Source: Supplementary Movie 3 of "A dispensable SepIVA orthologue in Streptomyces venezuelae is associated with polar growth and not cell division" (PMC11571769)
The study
SepIVA is reported to be an essential septation factor in mycobacteria. The authors ask what its orthologue does in S. venezuelae, a filamentous bacterium that grows as branching hyphae and later forms spores, using deletion mutants, fluorescent fusions and interaction tests.

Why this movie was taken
To follow SepIVA in living cells over time. Strain LUV169 (wild-type background) makes SepIVA with mNeonGreen at its N-terminus, from a constitutive promoter. Green is mNeonGreen-SepIVA, overlaid on phase contrast (grey). Hyphae also have some autofluorescence. Single panel. Cells grow in a CellASIC ONIX2 microfluidic system; after 4-6 h of vegetative growth, spent medium is pumped in to induce sporulation. Frames are 10 min apart; no clock is visible. Scale bar 10 µm.

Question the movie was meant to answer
Where is SepIVA in the hyphae, and does its distribution change over time?

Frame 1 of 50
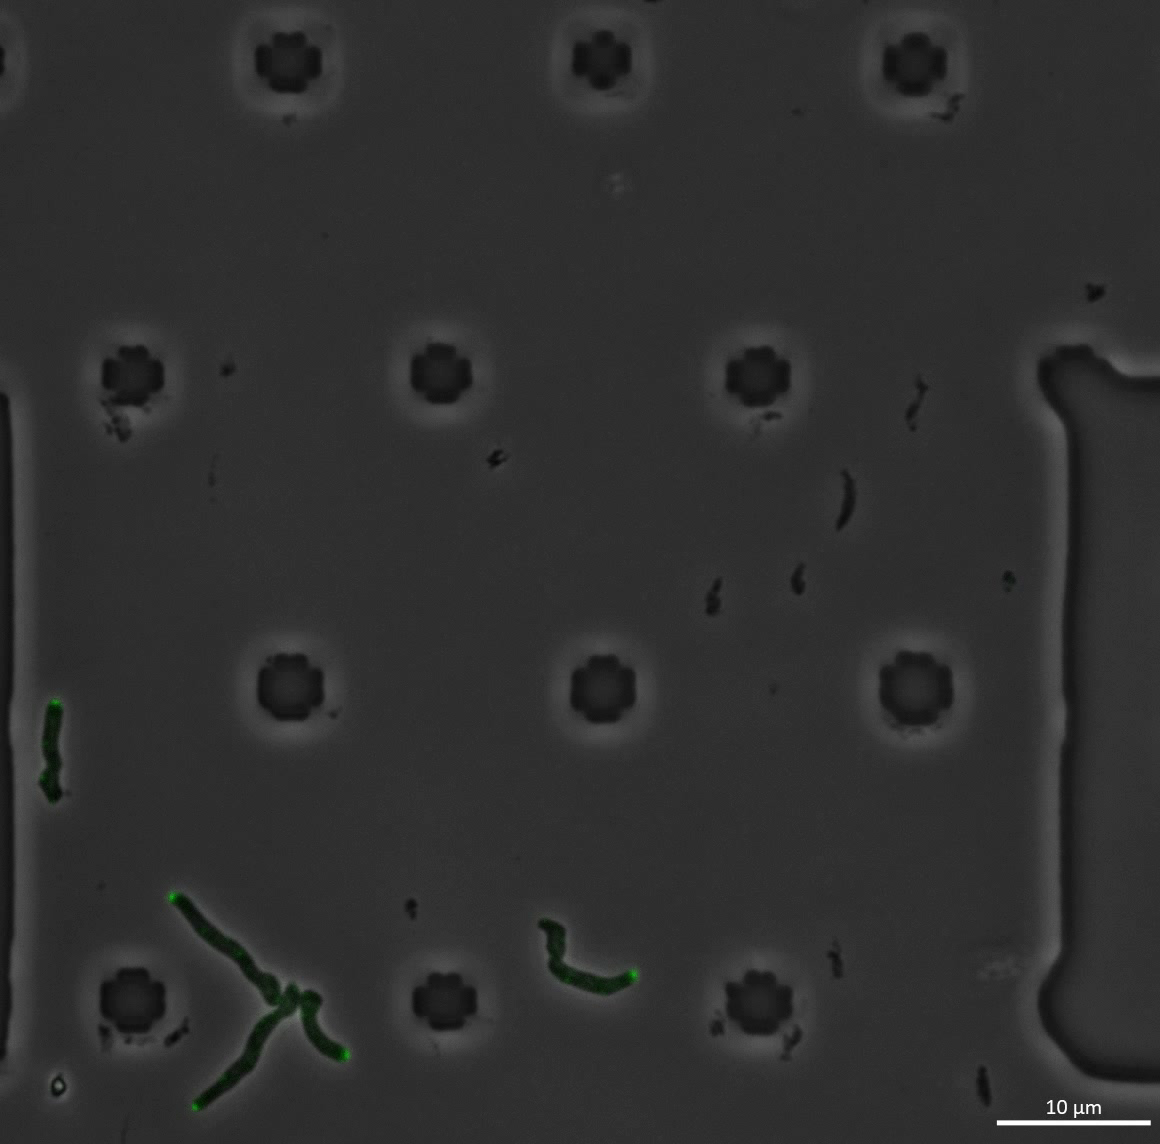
Streptomyces venezuelae is starting its vegetative life here as short germ tubes, with SepIVA already gathered at the ends where the cells grow. In Streptomyces, the coiled-coil protein DivIVA is known to mark hyphal tips and organise wall synthesis there, so hyphae lengthen at their ends and branch where new tip complexes form. Division is separate: FtsZ builds occasional cross-walls in vegetative hyphae, which leave the compartments joined, and later ladders of septa that cut sporulating hyphae into spores.

The movie asks which of these sites mNeonGreen-SepIVA occupies, and whether that changes once spent medium induces sporulation. Because its promoter is constitutive, a change in pattern would more likely reflect recruitment or turnover of the protein than developmental control of its gene.

At this point the germ tubes are only about 5-10 µm long. A lone germling near the chamber wall, another further in, and a cluster of three arms, probably from neighbouring spores, each carry one compact focus at the free tip, while the lumpy opposite ends, likely the spore remnants, have none. Fainter signal along the cell bodies could be diffuse SepIVA or autofluorescence. No band crosses a hypha, so SepIVA looks polar rather than septal, fitting a place in or near the tip-growth machinery.

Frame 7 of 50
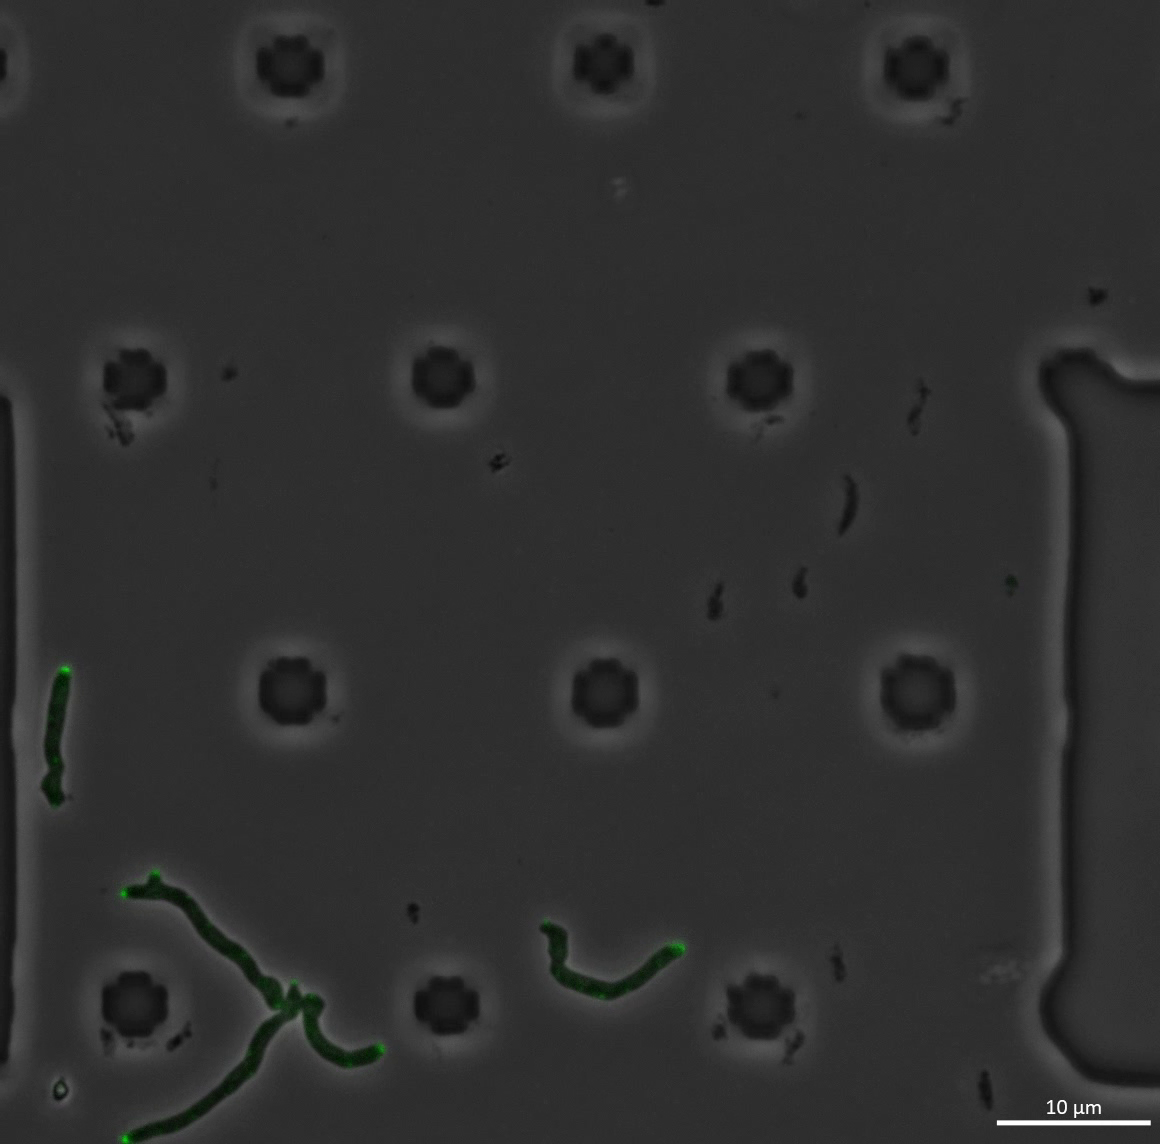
The germ tubes are elongating from their SepIVA-marked ends, and one is starting a branch. Each image is held for two or more frames, so at 10 min per image this stretch covers roughly 20-30 min rather than an hour. In that time each free tip advances about 2-5 µm and its compact focus stays at the very end, so SepIVA moves with the growing tip or is continually re-recruited there.

In the clustered arm nearest the wall germling, the single tip focus is first replaced by two lying less than 1 µm apart. They then separate: one stays on the main tip, the other caps a short side bud about 2.4 µm away. In Streptomyces, DivIVA tip foci are known to split and leave daughter foci that found branches (PMC3297577); SepIVA probably follows such a split here, though independent assembly of a second focus is possible.

Weaker foci now appear at the spore-end of the curved germling and at the cluster's centre, perhaps future outgrowth sites. No cross-band is visible, keeping SepIVA linked to polarity rather than septation so far.

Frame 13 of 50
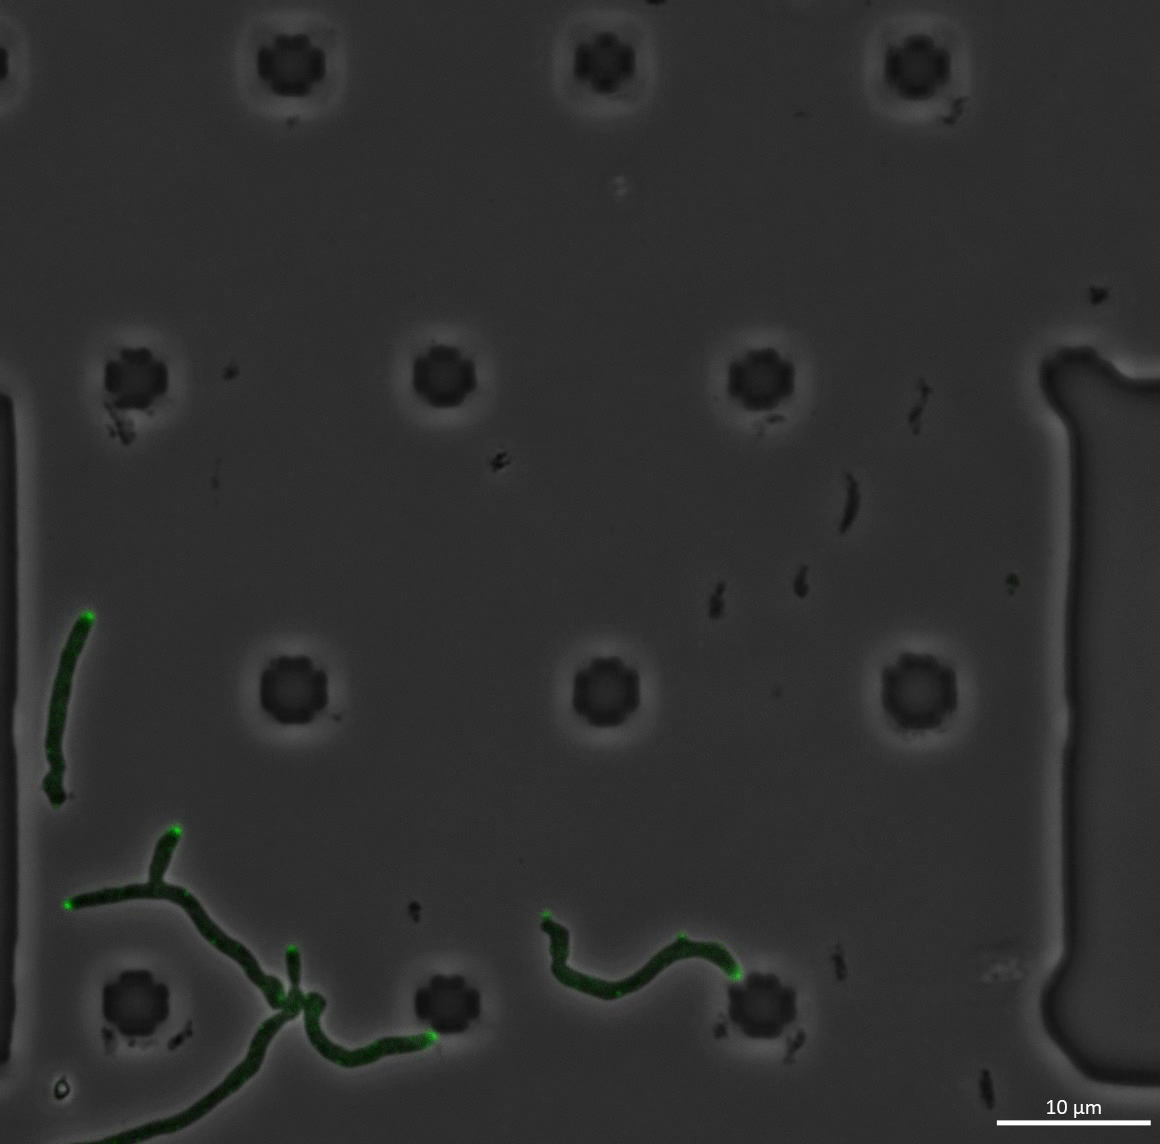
The branch sites marked by SepIVA have become working growth poles. In the upper arm of the cluster, the side bud has grown by about 3 µm into a short branch, while its parent tip advances nearly 4 µm, so branching has added a second axis of wall growth without stopping the first. Both tips keep a compact focus.

The weak focus at the cluster's centre now leads an outgrowth that has lengthened by about 2 µm, supporting the earlier idea that it marked a future pole. The focus at the curved germling's spore end has moved only about 0.5 µm, so that pole is slower or only starting.

The curved germling's leading focus now divides. Stretched along the tip at first, it resolves into two foci about 1.6 µm apart; the tip grows on with one, and the other stays on the flank where the tip had been. This is the behaviour known for DivIVA, whose tip foci shed daughters that seed branches (PMC3297577), so SepIVA probably rides on a splitting tip complex. Only a slight bump marks the spot so far.

Main tips grew roughly 3.5-4.5 µm in this half hour. Faint specks dot the bodies, but no cross-band appears, so SepIVA still tracks polar growth rather than visible septation.

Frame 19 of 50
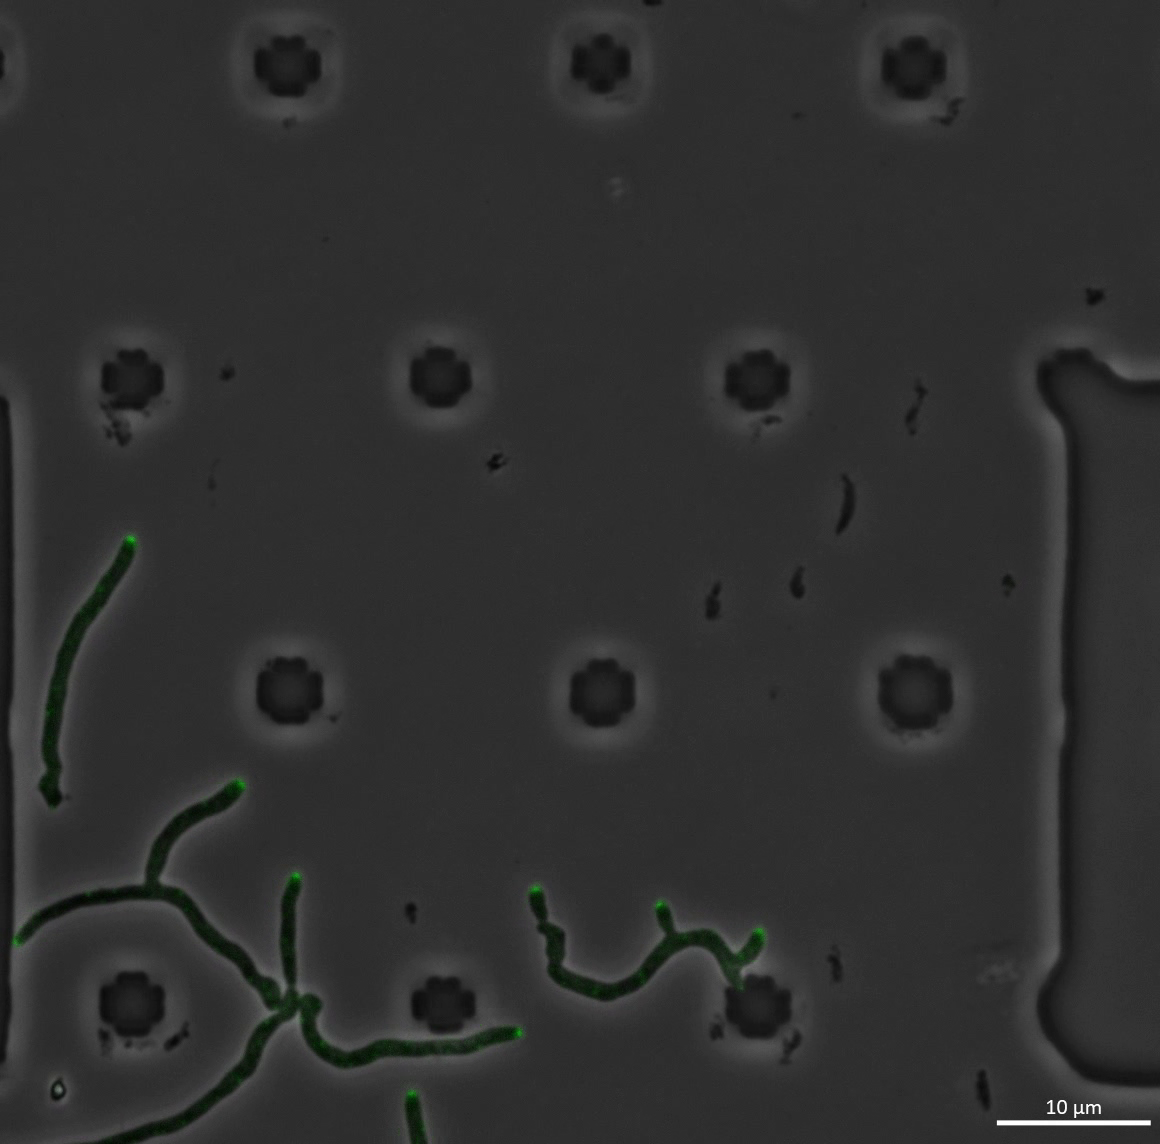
The hyphae are adding growth poles wherever SepIVA had gathered. On the curved germling, the flank focus shed earlier now caps a branch of about 2 µm, so it preceded visible outgrowth there. The slow spore-end pole is also extending, by nearly 2 µm.

That germling's leading tip slows as it runs into a chamber pillar. Its broad tip focus then resolves into two of similar strength about 1 µm apart, one at the pillar and one on the free flank. By the next image the pillar-side focus has gone and the flank one is brighter, and it now leads a side branch of roughly 3 µm. The polar complex probably split, with one daughter lost and the other kept at the freer site, although material could also have passed between them. In S. coelicolor, overproducing the kinase AfsK breaks the tip complex into daughters that found branches (PMC13432765); whether SepIVA follows that route is a guess. The cluster's arm that slid past its pillar kept its single focus.

Unobstructed main tips now advance about 4-6 µm in this half hour, faster than before, and a further SepIVA-capped hypha grows in from outside the field. Specks remain along the bodies, without visible septal bands.

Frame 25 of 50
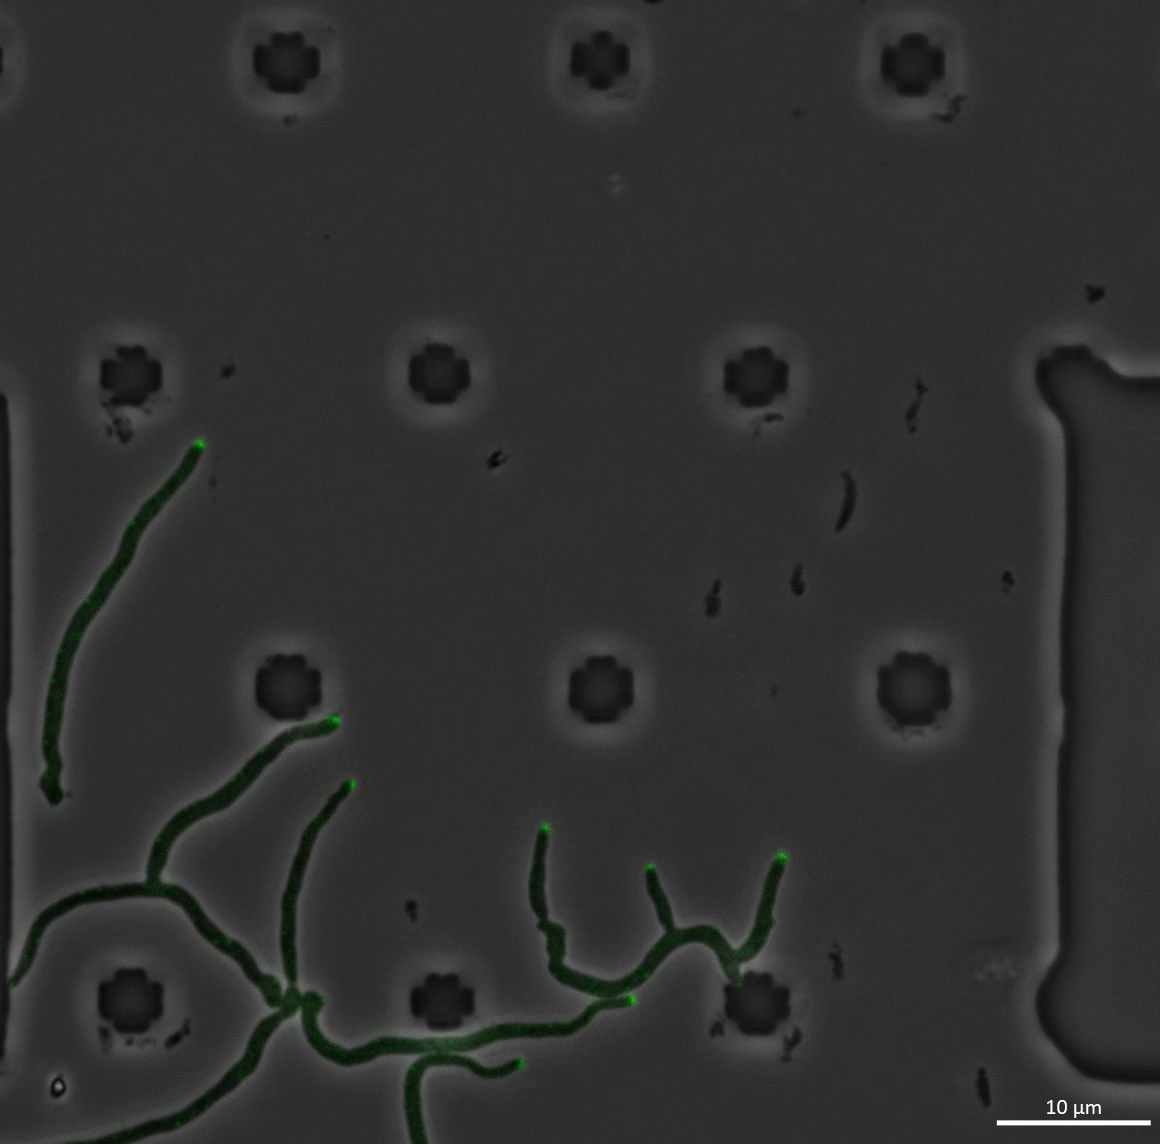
The hyphae are spending this half hour extending the poles they have, and SepIVA stays at nearly every growing tip. The longest unobstructed tips advance about 7-8 µm, up from 4-6 µm, whereas the curved germling's younger poles add about 2-5 µm. Older poles are probably supplied with wall precursors by a longer hypha.

Several tips meet obstacles and steer along them. The upper arm's branch touches a pillar and slides past, the hypha from outside turns on reaching another hypha, and the cluster's right arm bends along the curved germling. All three keep their focus, so contact alone does not dismantle the SepIVA cluster.

The arm that ran into the chamber wall behaves differently. Its tip slows from about 1.8 to 1.0 µm per image and then almost stops, and its focus fades in parallel until little is left. The wall's dark edge may hide some signal, but a bright focus was visible at that edge before the tip slowed. SepIVA loss therefore goes with failing extension, as at the pillar, though neither case shows which comes first.

Small specks persist along the bodies, but no cross-band or sporulation ladder appears, so SepIVA still looks tip-associated about two hours in.

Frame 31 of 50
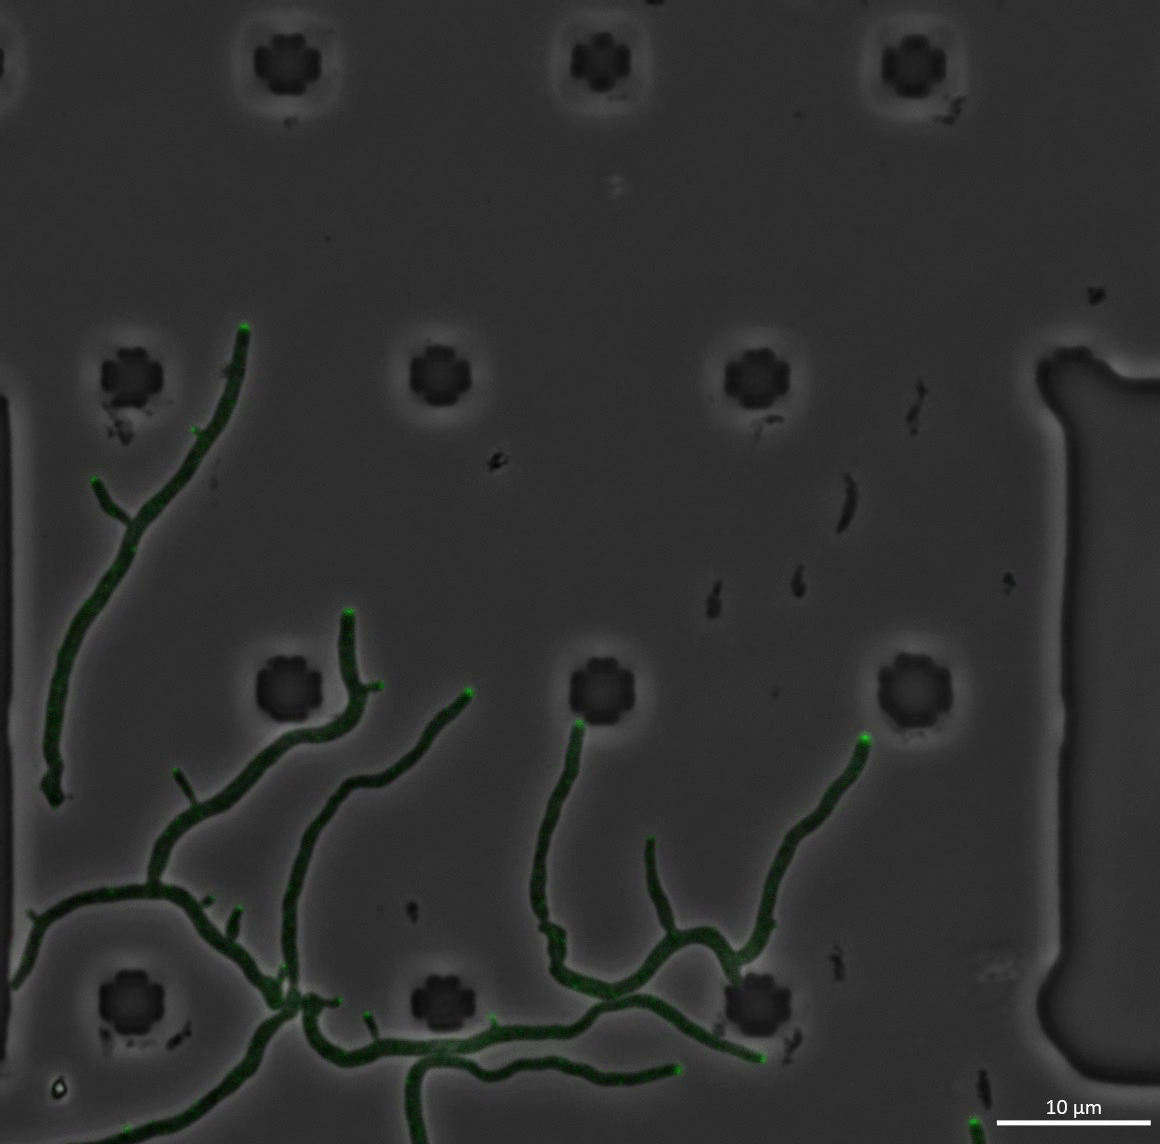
The hyphae have shifted from mainly extending existing poles to also building many new ones, and SepIVA marks much of this branching. Buds and short branches now line older hyphae, many well behind the tips, where polar clusters must have been left behind or newly built. Nearer the front, splitting is plain: on the upper arm's branch and the lone germling, a small focus stays on the flank where the tip had recently been and then becomes a bud. On the cluster's right arm, two SepIVA foci sit on the flank before a clear bud is visible. In the next image, about 10 minutes on, one caps a branch of roughly 1.5 µm and the other is just starting to protrude. Some other stubs have only weak or unresolved signal.

Branching has not starved the leading tips, which mostly advance 7-10 µm in this half hour with bright foci. The exception is the curved germling's middle branch, which nothing blocks. Its focus dims steadily and is now less than half its earlier strength, while the branch still adds about 0.6-0.75 µm per image. SepIVA is therefore falling before extension slows there.

No septal band or sporulation ladder is visible about two and a half hours in, consistent with continued vegetative growth.

